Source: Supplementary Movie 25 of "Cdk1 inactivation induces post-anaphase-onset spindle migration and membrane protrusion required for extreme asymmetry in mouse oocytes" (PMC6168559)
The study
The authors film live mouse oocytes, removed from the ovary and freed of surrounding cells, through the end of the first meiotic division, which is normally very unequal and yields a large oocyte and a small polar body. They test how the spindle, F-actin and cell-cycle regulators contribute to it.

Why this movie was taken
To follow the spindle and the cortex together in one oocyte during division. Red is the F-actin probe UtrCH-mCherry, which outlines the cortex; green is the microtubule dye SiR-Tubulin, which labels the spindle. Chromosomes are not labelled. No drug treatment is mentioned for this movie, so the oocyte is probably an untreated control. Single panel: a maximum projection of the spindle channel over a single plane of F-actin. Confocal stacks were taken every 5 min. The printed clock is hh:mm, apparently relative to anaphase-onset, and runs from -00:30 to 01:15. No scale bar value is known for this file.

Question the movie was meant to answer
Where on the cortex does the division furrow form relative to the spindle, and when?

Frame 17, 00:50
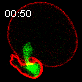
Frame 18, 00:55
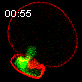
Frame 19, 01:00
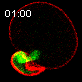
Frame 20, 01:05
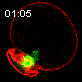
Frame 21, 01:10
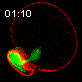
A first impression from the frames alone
After furrowing the polar body pinches, and its spindle remnant moves from end to end and partly back. Seen: the bud end without spindle pinches at 00:45 and relaxes; by 00:55 the remnant occupies that end, at 01:05 it is central, and at 01:10 it is again spread along the bud. The oocyte cortex stays smooth. Inference: leftover cap actomyosin could contract at alternate ends, as in oscillating dividing cells, or the bud could roll around its tether, possibly with residual twist from the ring. The changing bud area in one plane favours tilt for part of it, but the local pinch is harder to explain by tilt alone.

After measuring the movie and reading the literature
Polar body's spindle half swings after furrowing
In one mouse oocyte the spindle half inside the newly cut-off polar body moved from one end to the other and partly back within about 20 minutes; of three other oocytes filmed finely enough to check, one showed similar wandering of polar-body chromosomes, and what moves them is untested.

The decisive tests are missing: no volumes, surface landmarks or myosin label exist for this movie, so the cause cannot be told. What can be said is what moved, and in how many oocytes.

Mouse oocytes end meiosis I by pushing half of the anaphase spindle into a bud and furrowing across its middle. This finding concerns the following hour. The bud's tubulin starts central (0.51 of bud length at 00:15), creeps to the lower-right end (0.30 at 00:50), jumps to 0.61 in five minutes and 0.72 in ten, then goes to 0.41, 0.65 and 0.40. The oocyte outline hardly shifts. The pinch of the empty end is visible but shallow: 1.8 px at 00:45, absent at 00:15-00:25 and from 00:55 on.

Of five other movies, three are testable. Movie 2 swings: polar-body chromosomes move 7.6-21.4 px per five minutes over 00:25-00:45 while egg chromosomes move 0.4-1.9 px. An earlier step moved both by about 6 px, and the printed clock overlaps the polar body. Movie 6 pinches lastingly at its empty end but only drifts one way. Movie 3 does not swing: its polar-body chromosomes move 2.4-5.4 px per step up to 00:40 as the whole bud shifts, then 1.2-1.6 px. So 2 of 4 testable oocytes swing, counting this one, and pinch and swing come apart.

A pivot about the neck is my best reading at about 50%: both halves tilt and face-on actin patches appear in the bud. Several measurements weaken it. The halves are not a rigid rod (r 0.61; angle between them 128-236 deg). The compact remnant at 01:05 is matched by early in-plane frames, and its tubulin sum is no lower than at 00:35-00:50. Bud width follows the spindle (rho 0.86, non-independent frames), which contraction predicts equally. Whole-oocyte rolling is not excluded here, since a rolling sphere keeps its outline. The reader's contraction and rolling ideas therefore both stay open; ring twist has no evidence.

The paper prints one still of the flip, the last panel of Supplementary Figure 9a, without comment, and the passages found do not describe it. The nearest paper opened describes meiosis II spindle rotation before abscission; a meiosis I midbody paper, read in part, reports no swing in those passages. Nine searches of titles and abstracts found nothing closer, which is a limited negative. It is a modest, uncommented behaviour seen in a few oocytes.

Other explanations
Alternating cortical contraction moving cytoplasm and remnant end to end: about 25%. For: the dent is at the empty end before the jump, and bud width follows the spindle (rho 0.86). Against: in Movie 6 the empty end stays pinched for about 25 min (free-edge concavity 1.2-3.2 px, f11-16) with slow one-way drift and no reversal; Movie 2 swings with no pinch visible by eye. Myosin was not imaged. 
Whole-oocyte rolling, or z movement with a changing display plane: about 20%. For: single-plane actin, face-on actin patches, both halves tilt, no cytoplasmic landmark in this movie; not excluded here. Against: stable oocyte outline, though a sphere rolling keeps its outline; in Movie 2 the egg chromosomes are nearly still during the main PB swings. 
Twist released from the ring: under 5%, no evidence either way. 
Splicing or saturation: unlikely. Mean frame differences are 6-7 grey levels in f10-16 and 7.6-10 in f17-22, a rise without a single break; saturation rules out intensity claims.

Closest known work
Nearest opened: PMC3179692 (passages). Mouse meiosis II: cap protrusion and unilateral furrowing rotate the spindle perpendicular before abscission, and myosin inhibitors block it. Same: spindle rotation during polar body formation. Differs: second polar body, before bilateral furrowing, one turn. Left as new: reversible movement in the first polar body after furrowing, seen in 2 of 4 testable oocytes, cause unknown. 
PMC10602078 (preprint of PMC10654508; preprint opened by passages): meiosis I midbody cap, imaged every 20 min; no swing in the passages read. 
PMC8448345 (not opened, abstract): forces that rotate the meiosis II spindle. PMC10569601 (not opened, abstract): C. elegans oocyte-wide ingressions during polar body extrusion. Shape oscillation in dividing somatic cells is recalled background, not a test; searches 28 and 33 did not return that paper.

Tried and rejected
Stage drift (stable circle fit). Pinch as threshold artefact: the same measure finds nothing in f10-12 and a deeper lasting lobe in Movie 6. Regular oscillation: too few excursions. Rigid rod: not supported. End-on view at f20 from compactness: not specific, withdrawn as strong evidence. Pinch as necessary cause of the swing: the two come apart across Movies 2 and 6. Segmentation failed in f8-9 (open bud) and Movie 6 f7; those values were discarded. The PB outline in Movie 2 was not measured.

